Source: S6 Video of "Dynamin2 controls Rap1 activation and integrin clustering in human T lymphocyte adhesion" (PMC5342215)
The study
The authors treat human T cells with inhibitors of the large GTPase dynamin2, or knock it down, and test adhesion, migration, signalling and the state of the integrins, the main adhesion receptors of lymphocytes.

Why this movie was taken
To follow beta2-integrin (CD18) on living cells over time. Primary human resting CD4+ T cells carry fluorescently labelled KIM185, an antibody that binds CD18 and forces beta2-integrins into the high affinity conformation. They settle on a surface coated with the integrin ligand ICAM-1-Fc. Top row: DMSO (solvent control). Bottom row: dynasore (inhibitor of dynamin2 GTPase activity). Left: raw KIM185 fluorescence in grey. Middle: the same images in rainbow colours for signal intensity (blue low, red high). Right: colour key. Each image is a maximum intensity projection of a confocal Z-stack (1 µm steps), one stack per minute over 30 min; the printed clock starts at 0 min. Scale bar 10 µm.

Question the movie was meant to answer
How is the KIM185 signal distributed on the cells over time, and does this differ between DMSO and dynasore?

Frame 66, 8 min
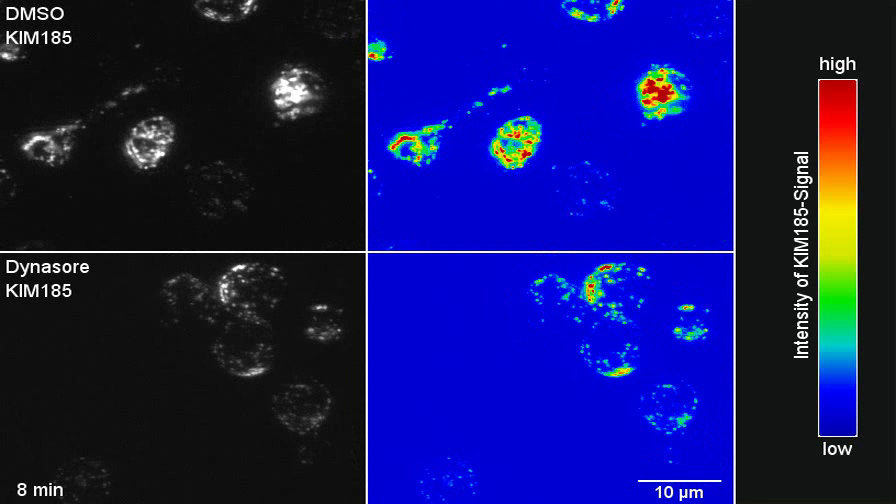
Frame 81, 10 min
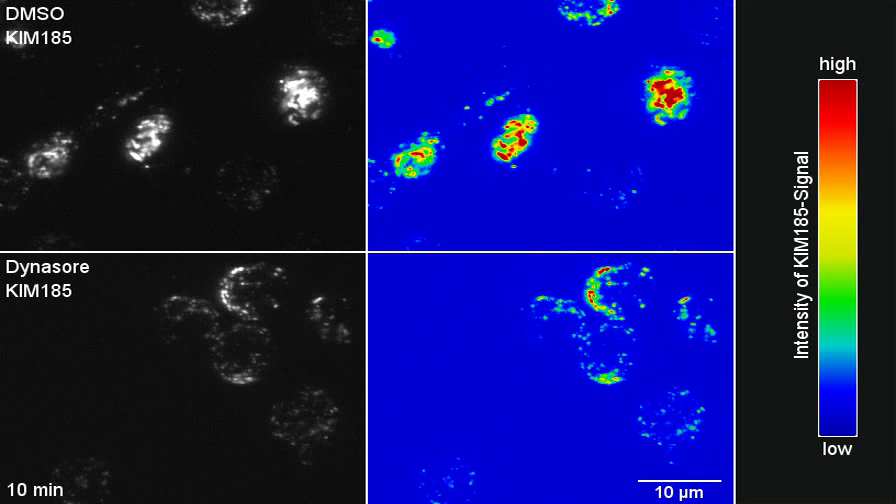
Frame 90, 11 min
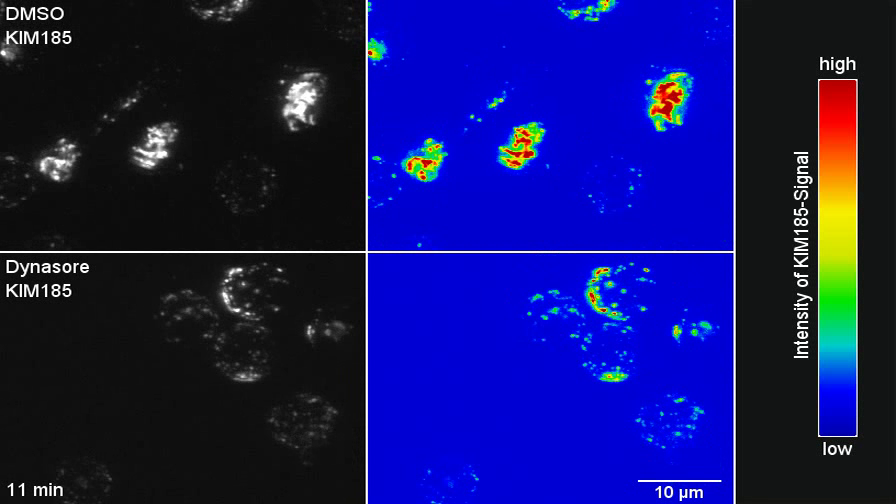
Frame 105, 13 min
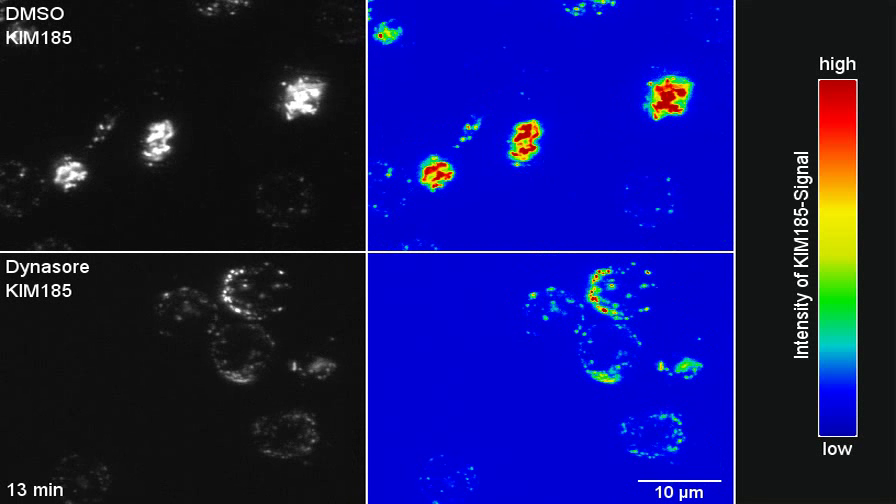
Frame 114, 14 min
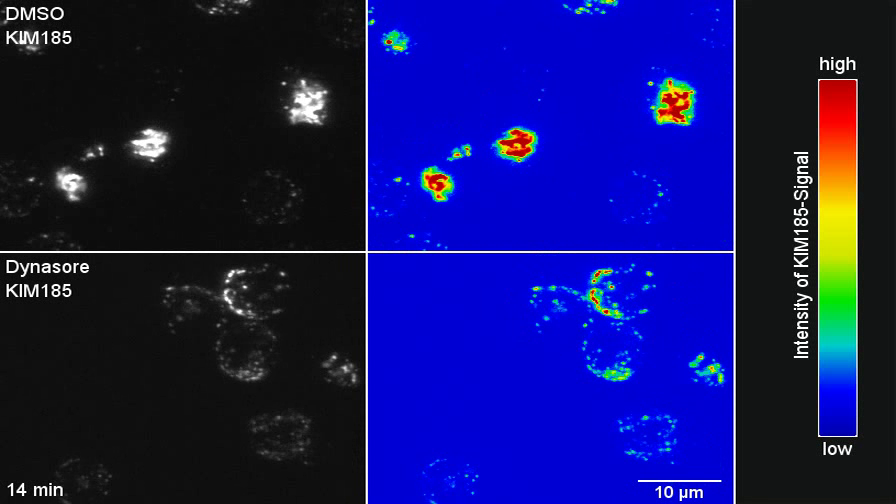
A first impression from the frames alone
CD18 moves to one side under dynasore without its clusters merging. In classic antibody capping of lymphocyte surface proteins, small clusters first merge into patches, and actomyosin then moves the patches to one pole. The best-labelled dynasore cell seems to separate these steps. It holds a one-sided CD18 crescent from about 2 min to the end, yet the crescent remains a row of separate beads. The three control cells both polarise and fuse their clusters into thick bands. Earlier measurements in the notes agree: the area holding half the signal falls about equally, but cluster half-width grows only in controls. Inference: transport to a pole may not need dynamin2 GTPase activity, while merging, through membrane folding, cortical actin or uptake into larger compartments, might. Dynasore's effects on cholesterol and actin are an alternative, and only one bright drug-treated cell is available.

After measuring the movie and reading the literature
Integrin beads stay one-sided in one dynasore cell
In the 1 bright dynasore-treated T cell of this movie the integrin label stays on one side as separate beads, while 3 of 3 followed bright control cells draw theirs into wide bands; but the drugged cell's beads do become fewer and brighter, 2 dimmer control cells also show beaded arcs, and a general failure of the cell to contract is a likelier cause than a block of a separate merging step.

Three tests this claim needs cannot be run here: knockdown in this assay, an actin or membrane marker, and bright dynasore cells matched in shape. The comparison is 1 bright dynasore cell against 3 bright controls.

When an antibody gathers a surface protein on a lymphocyte, small clusters usually grow into patches and are swept to one pole. The first reader proposed that dynasore leaves the sweeping intact but stops the merging.

Several measurements go against this. In the dynasore cell, spots fall from about 34 to 24 and the brightest become half as bright again while total signal falls about 15%, so clusters probably do coarsen, into beads too small to widen optically. The one-sided bias exists at clock 0 and strengthens only modestly, so transport is hardly shown. Two dimmer DMSO cells at the frame edges also carry beaded arcs.

The contrast itself is real. Texture width stays at 2.5 px in the dynasore cell and rises to 4.0-5.5 px in 3 of 3 controls. Clipping does not explain it, and random crowding of beads mostly does not. The half-signal area falls in all four cells.

Why the controls form bands is untested. The likeliest reading is contraction: the dynasore cell keeps its footprint, whereas all 3 controls shrink, and in 2 of 3 texture widens closely with shrinkage, though time is a confounder. The paper's S6A figure shows beads on a round cell beside a condensed mass on a polarised one, and the paper reports missing uropods and less F-actin under dynasore. Against this, the control crawler was elongated early on while its texture was still narrow, so shape alone is not enough. Signal level also matters: controls dimmed to the level of the other dynasore cells drop to 2.8-3.9 px, so those three dim cells decide nothing. Antibody binding in the population is similar with and without drug (Fig 9I).

The paper already states that KIM185 clustering is lost under dynasore and prints these cells. It does not mention, in what I read, the residual one-sidedness or the coarsening. A related separation is known: with myosin II or Rho-kinase inhibited, T cells become spherical yet flotillin and PSGL-1 still cap on one side. Dynasore also has dynamin-independent effects on rafts and actin.

So a genuine difference in texture remains, already reported in kind, with one unreported detail in one cell. A dynamin2-specific merging step is not supported.

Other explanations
1. Dynasore off-target effects on cholesterol, rafts, ruffling or F-actin (about 20%; may act through contraction). For: review PMC4396812 lists raft disruption, ruffling block and F-actin destabilisation as dynamin-independent. Against: nothing in S6 tests it; knockdown supports dynamin2 for adhesion and Rap1, not for KIM185 texture.
2. Bound-antibody load or choice of field (about 15%). For: most dynasore cells followed are dim; dimming controls numerically lowers their texture from about 4 to 5.5 to 2.8 to 3.9 px; dim DMSO cells stay beaded. Against: the bright dynasore cell overlaps the crawler in summed signal and tripled gain does not widen it beyond 3.1 px; Fig 9I shows overlapping KIM185 binding in the population.
3. Separate transport and merging steps, only merging needing dynamin2 (about 8%). For: half-signal area falls and polarity rises without wider texture in 1 of 1 bright cells. Against: beads coarsen; bias exists at t0; beaded arcs in 2 DMSO cells; no knockdown.
4. Neighbour contact or viewing geometry (about 7%; likely contributor to the crescent). For: the crescent faces a touching cell from about t4 on; maximum projection shows a sphere's edge as an arc. Against: the left bias precedes that contact.
Display saturation as cause of the width gap: excluded.

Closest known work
Nearest for the result: PMC5342215 (source, opened): same cells; reports that KIM185 clustering is lost with dynasore. Left as new: the residual one-sidedness and the bead coarsening in 1 cell.
Nearest for the idea: PMC3131241 (opened): in human T lymphoblasts blebbistatin or Y-27632 abolishes the contracted tail and leaves spherical cells, yet flotillin and PSGL-1 still cap on one side; latrunculin or jasplakinolide suppresses capping. Same: one-sided gathering on a round cell without a contracted uropod. Differs: other proteins and drugs, fixed cells, and caps described as coalesced rather than beaded.
PMC4136924 (opened): Mst1 loss or myosin inhibition misplaces low affinity LFA-1; no dynamin, no bead-size measure.
PMC4396812 (opened): review of dynamin-independent dynasore effects.
PMC5068534 (opened): beta2-integrin antibody beads polarise the MTOC in HIV-infected T cells; weakly related.
PMC5732150 (search summary only): myosin 1g and CD44 capping in B cells.

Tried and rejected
Saturation as cause of wide control texture: rejected (the capped cell's missing value in a check was a cropping error in my script and was redone). Random bead crowding as full cause: rejected for most later control points (on the dynasore cell the same test gives 2.8 simulated against 2.6 observed). No coarsening under dynasore: rejected. Contact with the neighbour as sole cause: rejected, bias at t0. Beading specific to the drug: rejected by 2 DMSO cells. Shape alone as sufficient cause: not upheld, the early crawler is elongated yet narrow in texture. Counting 3 dim dynasore cells as support: dropped, because dimmed controls largely lose the difference. Searches for dynamin with capping or patching found no direct precedent.

